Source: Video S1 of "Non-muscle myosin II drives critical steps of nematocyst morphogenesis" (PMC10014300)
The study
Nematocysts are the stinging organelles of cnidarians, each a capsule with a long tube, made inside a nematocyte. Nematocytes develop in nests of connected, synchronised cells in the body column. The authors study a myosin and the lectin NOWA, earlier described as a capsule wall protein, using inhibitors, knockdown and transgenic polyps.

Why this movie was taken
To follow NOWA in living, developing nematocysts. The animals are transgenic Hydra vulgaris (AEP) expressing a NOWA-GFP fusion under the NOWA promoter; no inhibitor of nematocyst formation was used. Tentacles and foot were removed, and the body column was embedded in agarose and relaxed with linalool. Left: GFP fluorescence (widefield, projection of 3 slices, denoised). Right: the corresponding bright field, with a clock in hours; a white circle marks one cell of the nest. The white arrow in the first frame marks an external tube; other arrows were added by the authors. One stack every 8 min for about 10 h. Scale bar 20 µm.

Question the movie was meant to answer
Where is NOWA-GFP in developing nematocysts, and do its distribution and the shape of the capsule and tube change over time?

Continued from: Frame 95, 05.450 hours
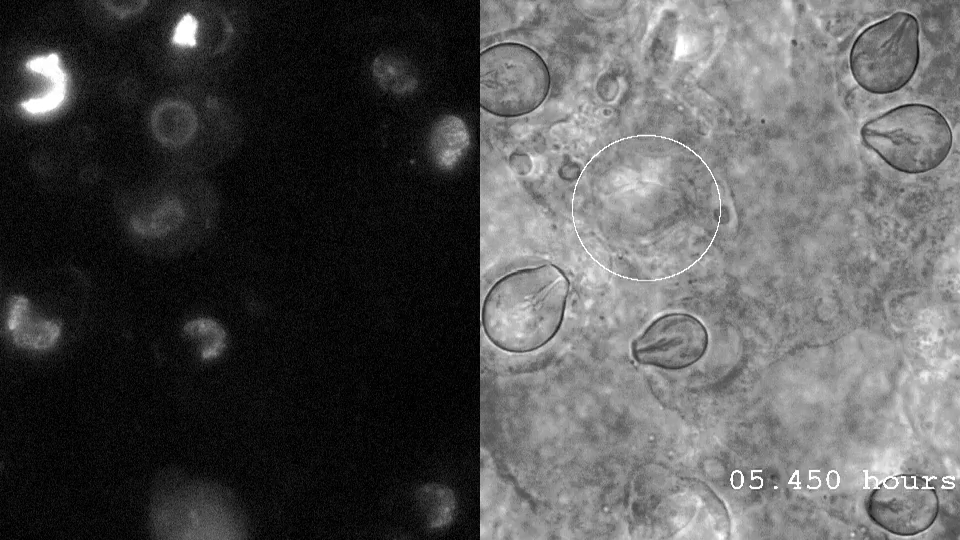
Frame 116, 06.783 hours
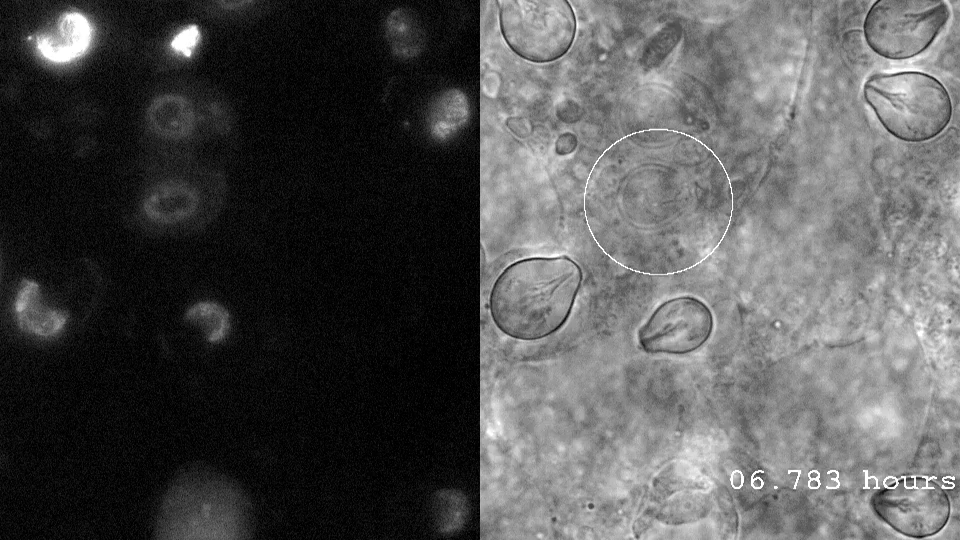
The circled capsule regains an oval NOWA-GFP ring, so tilt of a rounded but not quite spherical layer explains the earlier band best. The bent body opens into a ring with a dim centre by about 5.7 to 5.85 hours. From then on the centre stays at about six-tenths of the margin's brightness, against eight- to nine-tenths before, with only modest changes in shape. The flank sister keeps its ring at nearly the same size, with small spots on or inside it, so both capsules seem to be holding a shared organisation.

Bright field now shows a double oval outline in the circled cell, about 11 to 12 µm long, around a NOWA-GFP ring of about 9 by 8 µm. If this is the capsule wall, NOWA lies inside it, perhaps in matrix or around an invaginating tube rather than in the outer wall. The outline could instead be the edge of another focal level.

Dim NOWA-GFP and a spot cluster remain beside the flank capsule, and a dim halo surrounds the circled one, so secretory material, external tube or both probably persist. Both capsules remain weakly refractile, unlike their mature neighbours, which suggests that hardening and condensation are incomplete.

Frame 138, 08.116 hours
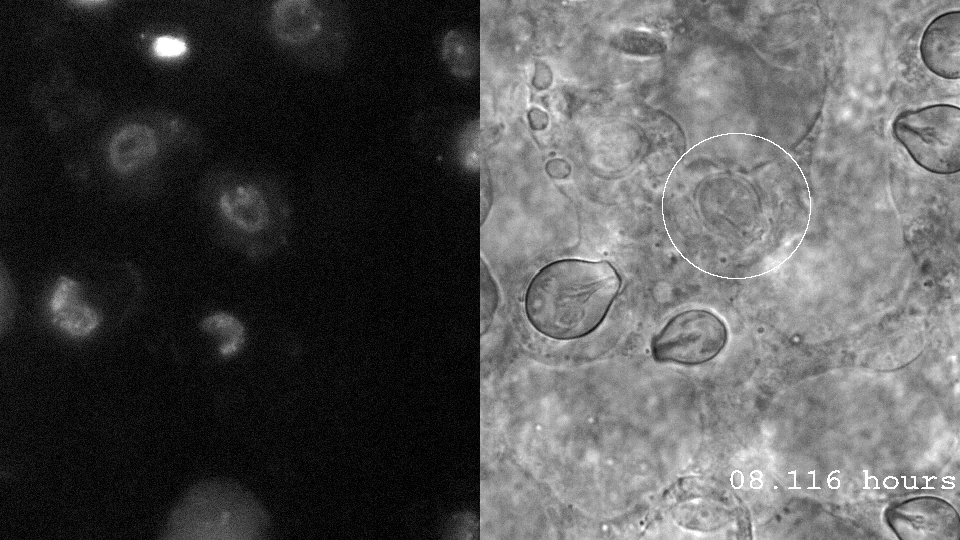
The circled nematocyst begins to show structure inside its capsule. At about 6.92 and 7.05 hours the authors' arrowhead marks a short, nearly straight line inside the bright-field outline. By about 7.6 hours a cluster of dark granules is visible at one end of the capsule, and by 8.116 hours the line runs toward it. This is probably the base of an invaginated tube or the early stylet apparatus at the future apex, though the line is not traceable as a tube.

The NOWA-GFP ring looks compact near 7.18 hours, reopens as an oval by 7.45, and at 8.116 is oblique, with brighter spots along one side; the compact phase passes quickly, so it was probably tilt. The flank sister's ring turns similarly irregular, then recovers. In both cells the ring is smaller than the capsule outline, which strengthens the reading that NOWA lies inside the wall, around or within a tube or its adjoining matrix. Dim haloes and spots persist outside both capsules.

Between 7.85 and 8.116 hours the two sisters move from about 15 to 21 µm apart while the mature pair shifts less, so the tissue is deforming again. Another ringed, haloed capsule has come into view since about 7.5 hours, probably the middle sister returning. The nest capsules remain weakly refractile.

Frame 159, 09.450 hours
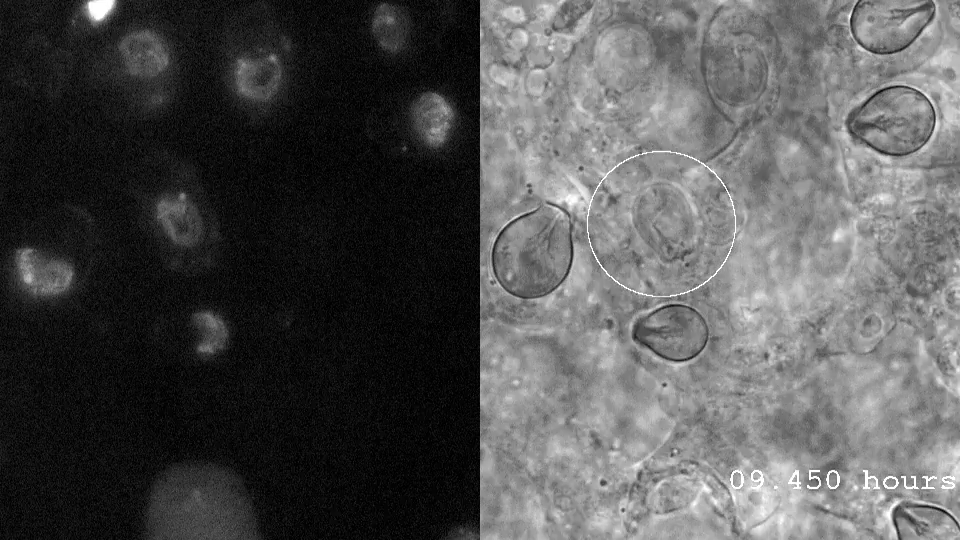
The circled nematocyst keeps its internal NOWA-GFP layer while bright field shows structure being built inside the capsule. The bent internal line recurs in view after view and points toward a persistent group of dark granules at one end, where the capsule narrows. Throughout, the half of the layer facing the granules is about a fifth dimmer than the opposite half, where the main punctum lies. If the granules are early stylets at the apex, this is the same polarity as in mature capsules. The ring narrows between about 8.5 and 9.2 hours, then reopens as an elongated oval, so tilt remains likelier than collapse.

The dim NOWA-GFP outside the capsule also becomes clearer. From about 8.9 hours it encloses a round, darker area beside the capsule, probably the nucleus, so much of this signal is fusion protein in the cytoplasm's secretory pathway. A few spots near the granules could be vesicles or remaining external tube.

In the third ringed capsule the layer opens by about 9.2 hours into a cup that faces its own dark granules and axial line. The flank capsule keeps its ring, and all three stay weakly refractile, suggesting incomplete maturation. Two mature nematocysts now better in view concentrate NOWA-GFP at the base, opposite their stylets. The circled and flank cells separate further, to about 28 µm, mostly after 8.9 hours.

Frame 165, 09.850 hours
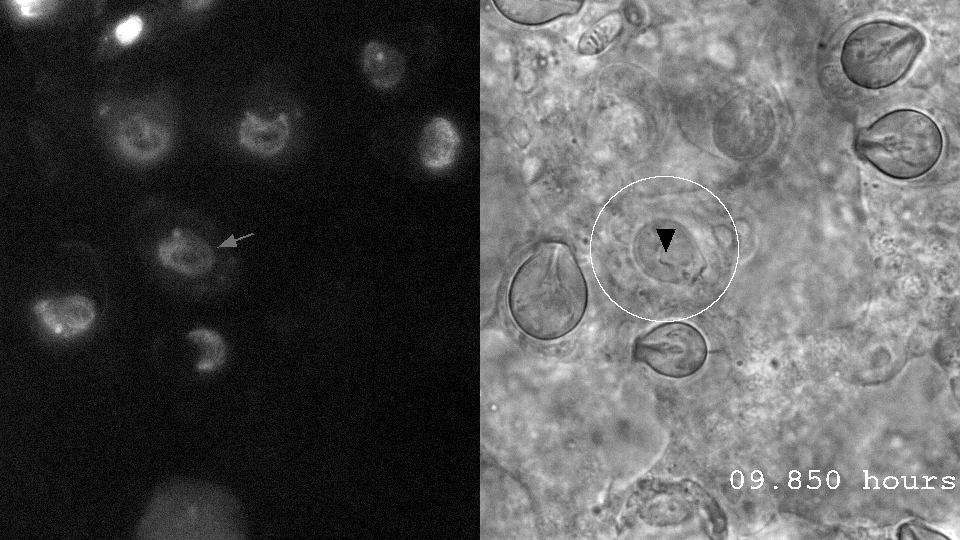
The circled nematocyst ends this interval with NOWA-GFP still held as an inner layer while something is being built inside the capsule. Its outline and ring both turn from a narrow oval to a broader one, again pointing to tilt. The short bent line still lies inside, where the authors place an arrowhead; it is probably invaginated tube or early stylet, though its path cannot be followed. Dim NOWA-GFP outside persists. Its earlier outline around a probable nucleus makes cytoplasm the main source, but some external tube is not excluded.

The neighbouring capsule keeps its cup, with spots on the rim and the gap turned toward its own granules and axial line. It resembles the mature crescents, so this layer may be their precursor, with the gap perhaps lying where the tube enters and the stylets form. In the large mature nematocyst, NOWA-GFP overlaps faint coil-like texture at the base. The thin arc along the apical outline, present since the start, persists; a minor wall pool remains possible, but scatter is not excluded.

The nest sisters move back toward the circled cell, the flank sister from about 28 to 21 µm. They were about 15 µm apart at 7.85 hours, so only part of the separation has been reversed.

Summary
Each nematocyte builds its capsule inside a large post-Golgi vesicle. From other work, the tube grows outward from one end and then invaginates as the wall is compacted [PMC4863159].

At 0 h the nest is at the external-tube stage: five pear-shaped capsules with tapering necks, filled diffusely with NOWA-GFP plus puncta. Tissue shear and tilting shift the cells, and most necks lose their definition by about 2.25 h.

From about 1.9 to 2.8 h one sister forms spots, then a loop, on the neck side of its bulb. The circled capsule follows at 2.9 to 3.05 h and the others by 3.9 h, each acquiring a brighter margin or line. The layer then persists as rings, ovals, a transient bent band and a cup, with tilt explaining much of the variation; its centre falls to about six-tenths of the margin's brightness. Bright field shows an outline larger than the layer from about 5.2 h, a short internal line from about 6.9 h, and dark granules at one end from about 7.6 h. Dim NOWA-GFP persists outside the capsules, late on around a probable nucleus. The capsules remain weakly refractile beside mature nematocysts, so maturation is probably unfinished.

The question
Partly answered. Distribution is the clearer part: NOWA-GFP goes from diffuse lumen with puncta (0–1.45 h) to a loop or marginal layer (2.8–3.05 h) and a ring or cup (5.7, 9.85 h), while mature capsules carry mainly basal crescents. The layer, about 9 by 8 µm inside an outline of 11 to 12 µm, argues against a uniform coat of the outer wall and fits coiled tube or the matrix around it, which widefield cannot separate. Shape also changes: pear-shaped capsules with necks (0 h) become rounded or oval ones (after 3 h). This fits tube invagination, but no tube is followed inward, and the internal line could be tube, stylet or fold.

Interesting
1. Mature capsules concentrate NOWA-GFP opposite the stylets. The nest acquires the same polarity: in the circled capsule the half of the layer facing the dark granules is about a fifth dimmer, and a neighbour's cup opens toward its own granules. The polarity is fairly certain; that this layer becomes the crescent, with its gap at the stylets or tube entry, is tentative. Test: confocal or expansion microscopy with minicollagen and tube markers, following one capsule to maturity.

2. Early puncta lie mostly toward the broad end and often turn with the capsule, suggesting NOWA aggregates held in a gel-like matrix or vesicles docked outside. Confidence is moderate, since some puncta shifted independently. In one sister a basal punctum weakens as the loop appears, so aggregates might supply it. Test: correlative electron microscopy, and photobleaching of puncta against lumen.

3. Sisters change out of step, by up to about an hour or more, so layer assembly may be timed by each capsule rather than the nest. The dim NOWA-GFP outside need not be external tube: it encloses a probable nucleus, and minicollagen-1 leaves a similar halo in the secretory pathway during invagination [PMC4863159]. Confidence is moderate for the halo and low for the timing, given blur and tilt. Test: fast three-dimensional imaging with tube-membrane and Golgi markers, comparing sisters in unperturbed nests.

